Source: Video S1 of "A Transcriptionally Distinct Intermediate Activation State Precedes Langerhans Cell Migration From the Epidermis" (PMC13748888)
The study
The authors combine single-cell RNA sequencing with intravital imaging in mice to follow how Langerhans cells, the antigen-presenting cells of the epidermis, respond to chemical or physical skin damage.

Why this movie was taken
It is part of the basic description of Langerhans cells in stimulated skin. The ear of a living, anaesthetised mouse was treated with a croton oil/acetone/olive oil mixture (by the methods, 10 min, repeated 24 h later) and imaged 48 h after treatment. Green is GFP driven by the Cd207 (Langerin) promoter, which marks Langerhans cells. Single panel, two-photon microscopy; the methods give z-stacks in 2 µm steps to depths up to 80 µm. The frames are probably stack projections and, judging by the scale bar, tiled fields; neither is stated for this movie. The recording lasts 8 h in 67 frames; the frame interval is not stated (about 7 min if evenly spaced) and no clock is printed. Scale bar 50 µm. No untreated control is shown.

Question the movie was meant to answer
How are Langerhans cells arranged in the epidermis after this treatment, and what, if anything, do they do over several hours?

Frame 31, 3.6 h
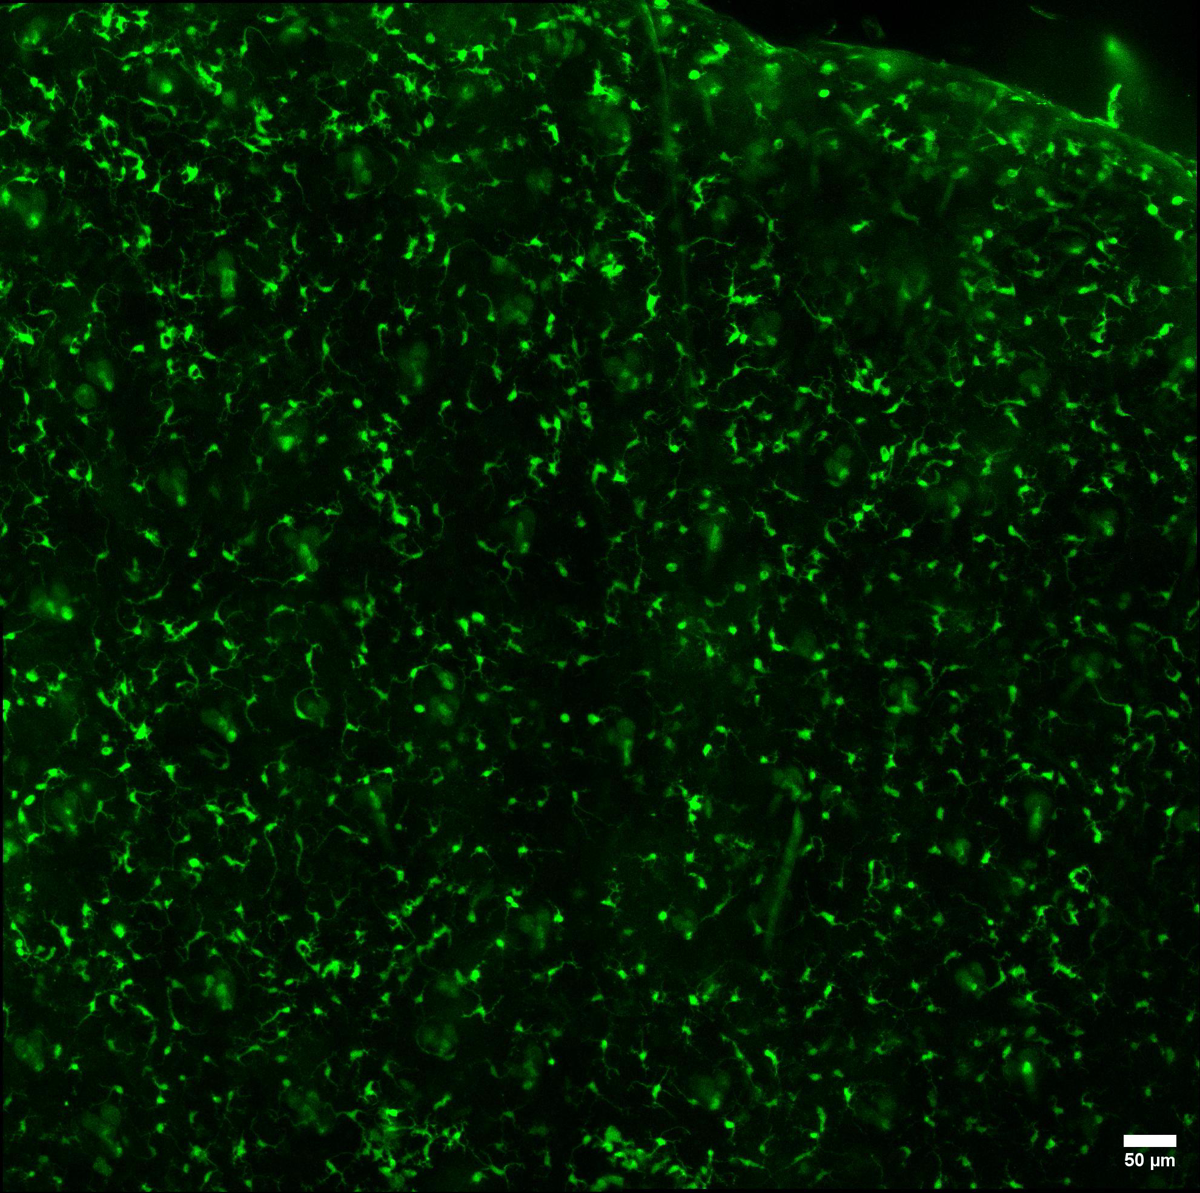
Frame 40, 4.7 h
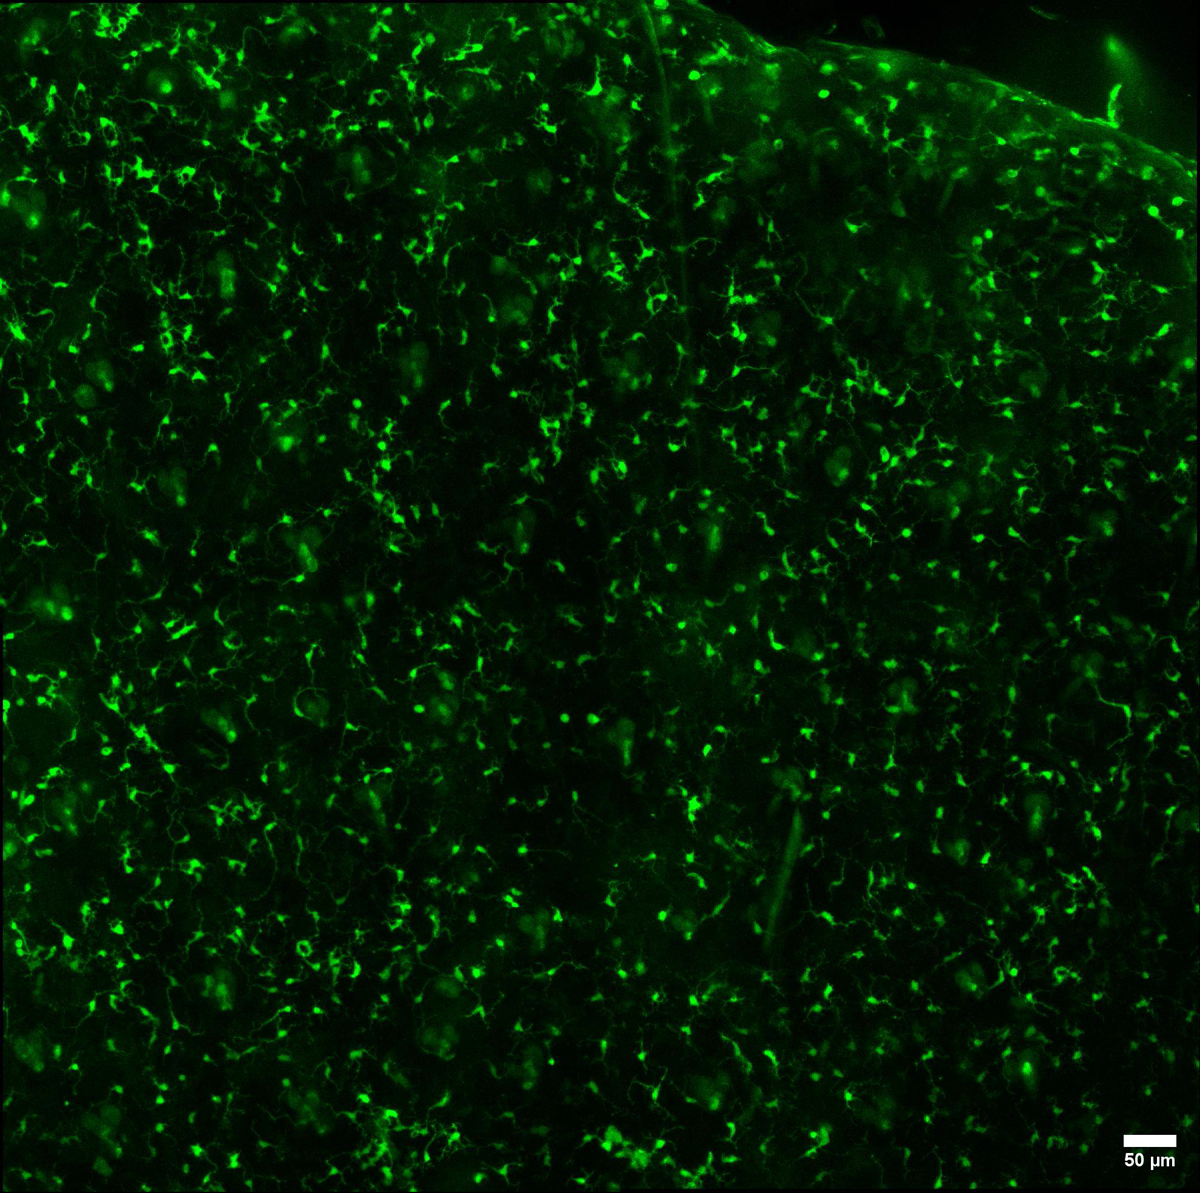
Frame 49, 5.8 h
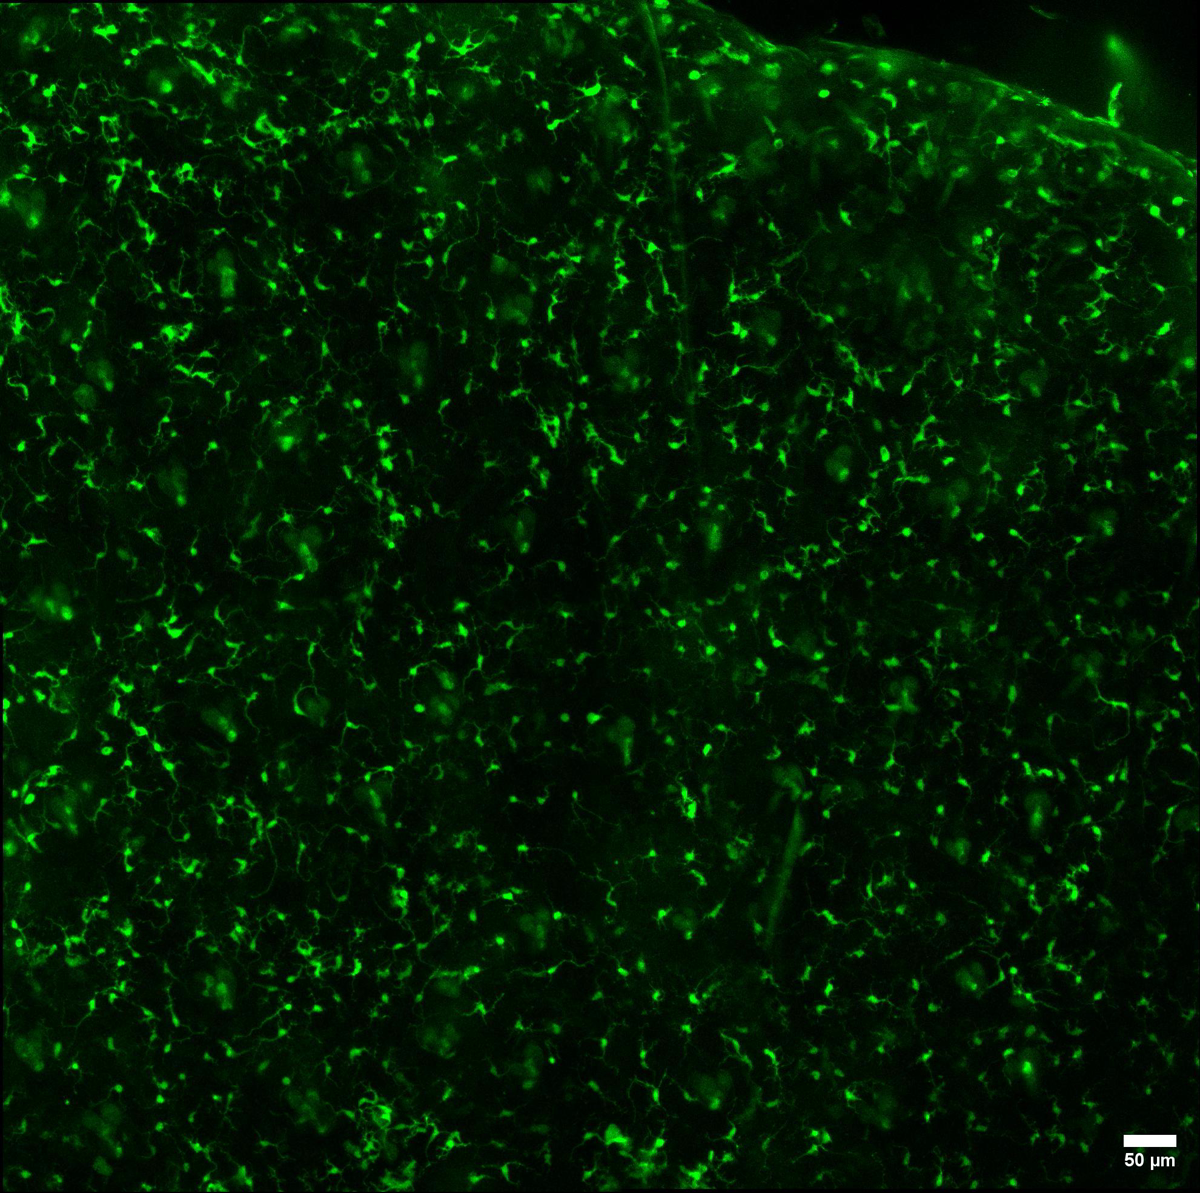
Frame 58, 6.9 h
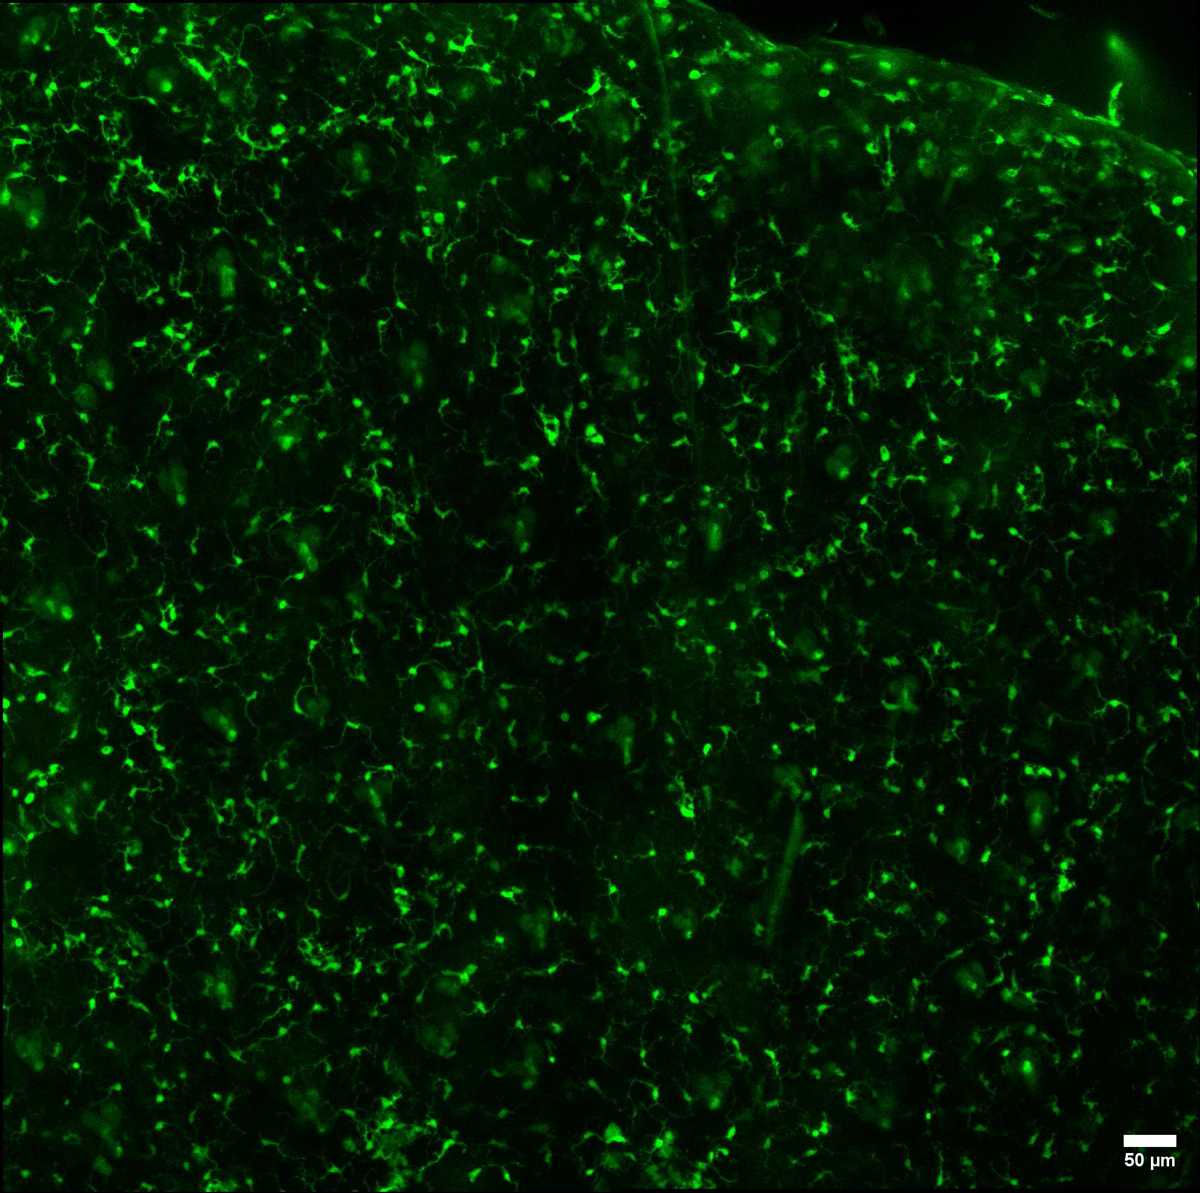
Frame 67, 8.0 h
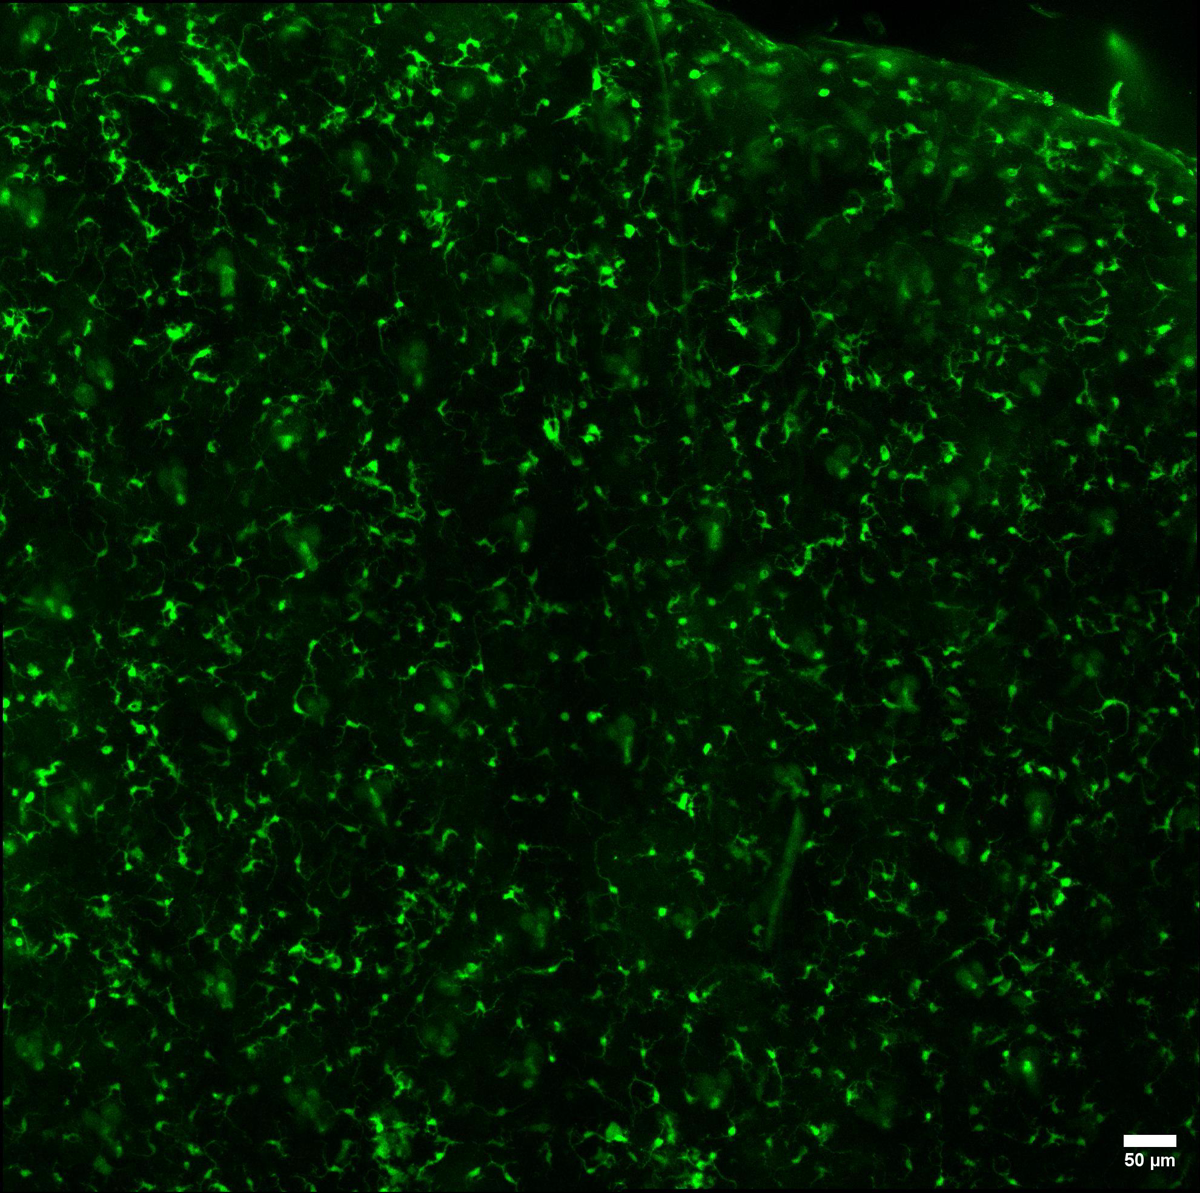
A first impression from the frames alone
Stop-and-go migration with a repeated stretch, slide and round-up cycle. The cell extends a process about 60 µm from 4.8 h, its body follows by 5.8 h, it rounds by 6.8 h after about 40 µm, then stretches again from about 7.0 h and ends about 60 µm from its start. That is nearly two cycles, each about two hours. Inference: this resembles saltatory movement in which a process explores first and the nucleus is pulled after it, rather than steady amoeboid crawling. If it is general, extending and compacting cells elsewhere could be phases of one motility cycle, some without net movement.

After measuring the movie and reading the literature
Skin immune cells move toward their longest arm
In one film of inflamed mouse ear skin, one Langerhans cell reached out, slid along its arm, balled up and reached again, and in 43 of 50 measured moves the cell's longer arm already pointed where it was about to go; the balling-up and a regular rhythm were not shown to be general.

The single cell is real and does roughly what the first reader described; the general cycle is not supported. Two of the tests it needs came out against it: moving and paused cells have the same length (29.0 v 29.3 µm, n=16), and bursts come 0.6-5.6 h apart with no two-hour peak, with one burst only in 18 of 50 movers. A speed test against localisation noise, nuclear and actin labels, depth and an untreated control were not available or not run.

The cell lies between a faint hair shaft and a dim, sparse patch in the upper right. For the first 4.8 h its body stays put. At 5.0-5.1 h a process reaches about 40 µm ahead of a still stationary body, although at that moment it touches a neighbour's process, which may add to the signal. The rear then advances about 30 µm by 6.4 h, and at 6.8 h the cell is a compact 20 µm body, 37 µm on. It stretches to 41 µm at 7.0 h and ends 62 µm away, without rounding fully again: one and a half cycles. Drift is below a pixel per frame, and one body can be followed throughout, so overlap of two cells is unlikely.

Elsewhere I took each automatic track's largest move of at least 12 µm in about an hour: 50 of 782 long tracks. At onset the process reached 23 µm forward and 10 µm back; forward was longer in 43 of 50, against 52% in static cells with random directions. The bias holds in smooth tracks (23 of 26) and isolated cells (18 of 18). It is already there, more weakly, over an hour earlier. So what is seen is a lasting polarity that predicts direction and sharpens at departure; that each move begins with a new reach is untested outside the target and one other inspected cell. That other cell advances in many small steps, not clear jumps.

Nuclear pulling, myosin and dependence on croton oil are inference. There is one animal and one field.

The source paper uses the movie only for disordered spacing. Fig S2 shows redistribution over days; main Fig 1 was not available to view; no single-cell movement measure was found in the parts read. The nearest work is dendrite-first navigation in zebrafish Langerhans cells; movement within mouse epidermis near wounds and dendrite cycling without travel are also known. What is left as new is the count in living mouse skin and one repeated sequence.

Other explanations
1. Two overlapping cells in projection. FOR: the tip meets a neighbour's process at frames 42-45; another bright cell reaches towards it at frames 64-67; signal dips at frame 49. AGAINST: one body can be followed frame by frame, the rear leaves its place, signal before and after is similar. About 7%.
2. Movement in depth. FOR: the cell is dim and blurred while stretched; only a projection exists. AGAINST: it ends 62 µm away in the plane. As a full explanation about 5%; a contribution is not excluded.
3. Steady crawling. AGAINST in the target: still for about 4.8 h, then stop-start. NOT excluded for the population: no noise-calibrated speed test; track 279 moves in many small steps. About 3% for the target, about 35% for many of the other movers.
4. Ordinary dendrite extension-retraction with incidental body shift. FOR: known in Langerhans cells. AGAINST: direction follows the longer process in 43 of 50. About 10%.
5. Contact guidance along a neighbour's process. FOR: tip contact at frames 42-45; the neighbour's process shortens after frame 52. AGAINST: the cell continues past the contact. One case, untested.
6. Tracker jumping to a neighbour ahead, which would create the bias. FOR: 24 of 50 events contain a step of 6 µm or more. AGAINST: the bias holds in smooth (23 of 26) and isolated (18 of 18) sets. About 5%.

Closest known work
Nearest: PMC12516128 (opened, passages). Zebrafish Langerhans cells in skin explants probe round keratinocyte obstacles with dendrites before passing; the centrosome precedes the nucleus in 21/25 passages. Same: process explores first, body follows. Differs: fish, scratch wound, minutes. Left as new: a count of process direction against coming movement in living mouse epidermis (43 of 50), and one repeated stretch-slide-round sequence over hours.
PMC13418046 (opened, passages), same laboratory: mouse Langerhans cells near a wound move irregularly, independently of neighbours and epithelium; a Rac1 knockout in Langerhans cells is described. Same: movement within the epidermis of living mouse ear. Differs: punch wound, tracks; a search for 'protrusion', 'dendrite', 'elongat' and 'rounded' gave no match in its text.
PMC2583051 (opened, passages): Langerhans cells sessile at rest and 2-8 h after LPS, with occasional dendrite extension-retraction cycling (dSEARCH; cites Nishibu 2006, not opened). Differs: no travel.
PMC13365027 (opened, passages): body-mobile microglia in aged brain slices; no leading-process cycle seen there.
PMC11790904 (abstract only): neurons repeat leading-process extension and body translocation. PMC4491822 (abstract only): front myosin II slows immature dendritic cells. PMC12154774 (abstract only): preprint of the source.

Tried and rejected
Two wrong candidate patches beside the lower hair shaft were inspected first. A kymograph was unusable because neighbours entered the band; masked segmentation replaced it. Against the reading: no length difference between moving and paused cells, no 2 h rhythm, single bursts in 18 of 50, 7 of 50 moves not led by the longer process, early forward bias, and step-by-step advance of track 279. The length test used only 16-17 isolated cells, so it is weak either way. The lookup of the target in the automatic tracks printed no match, so the survey misses some movers, especially dim ones. The static null used other cells, not the movers with random directions; the within-cell forward-back comparison does not depend on it.

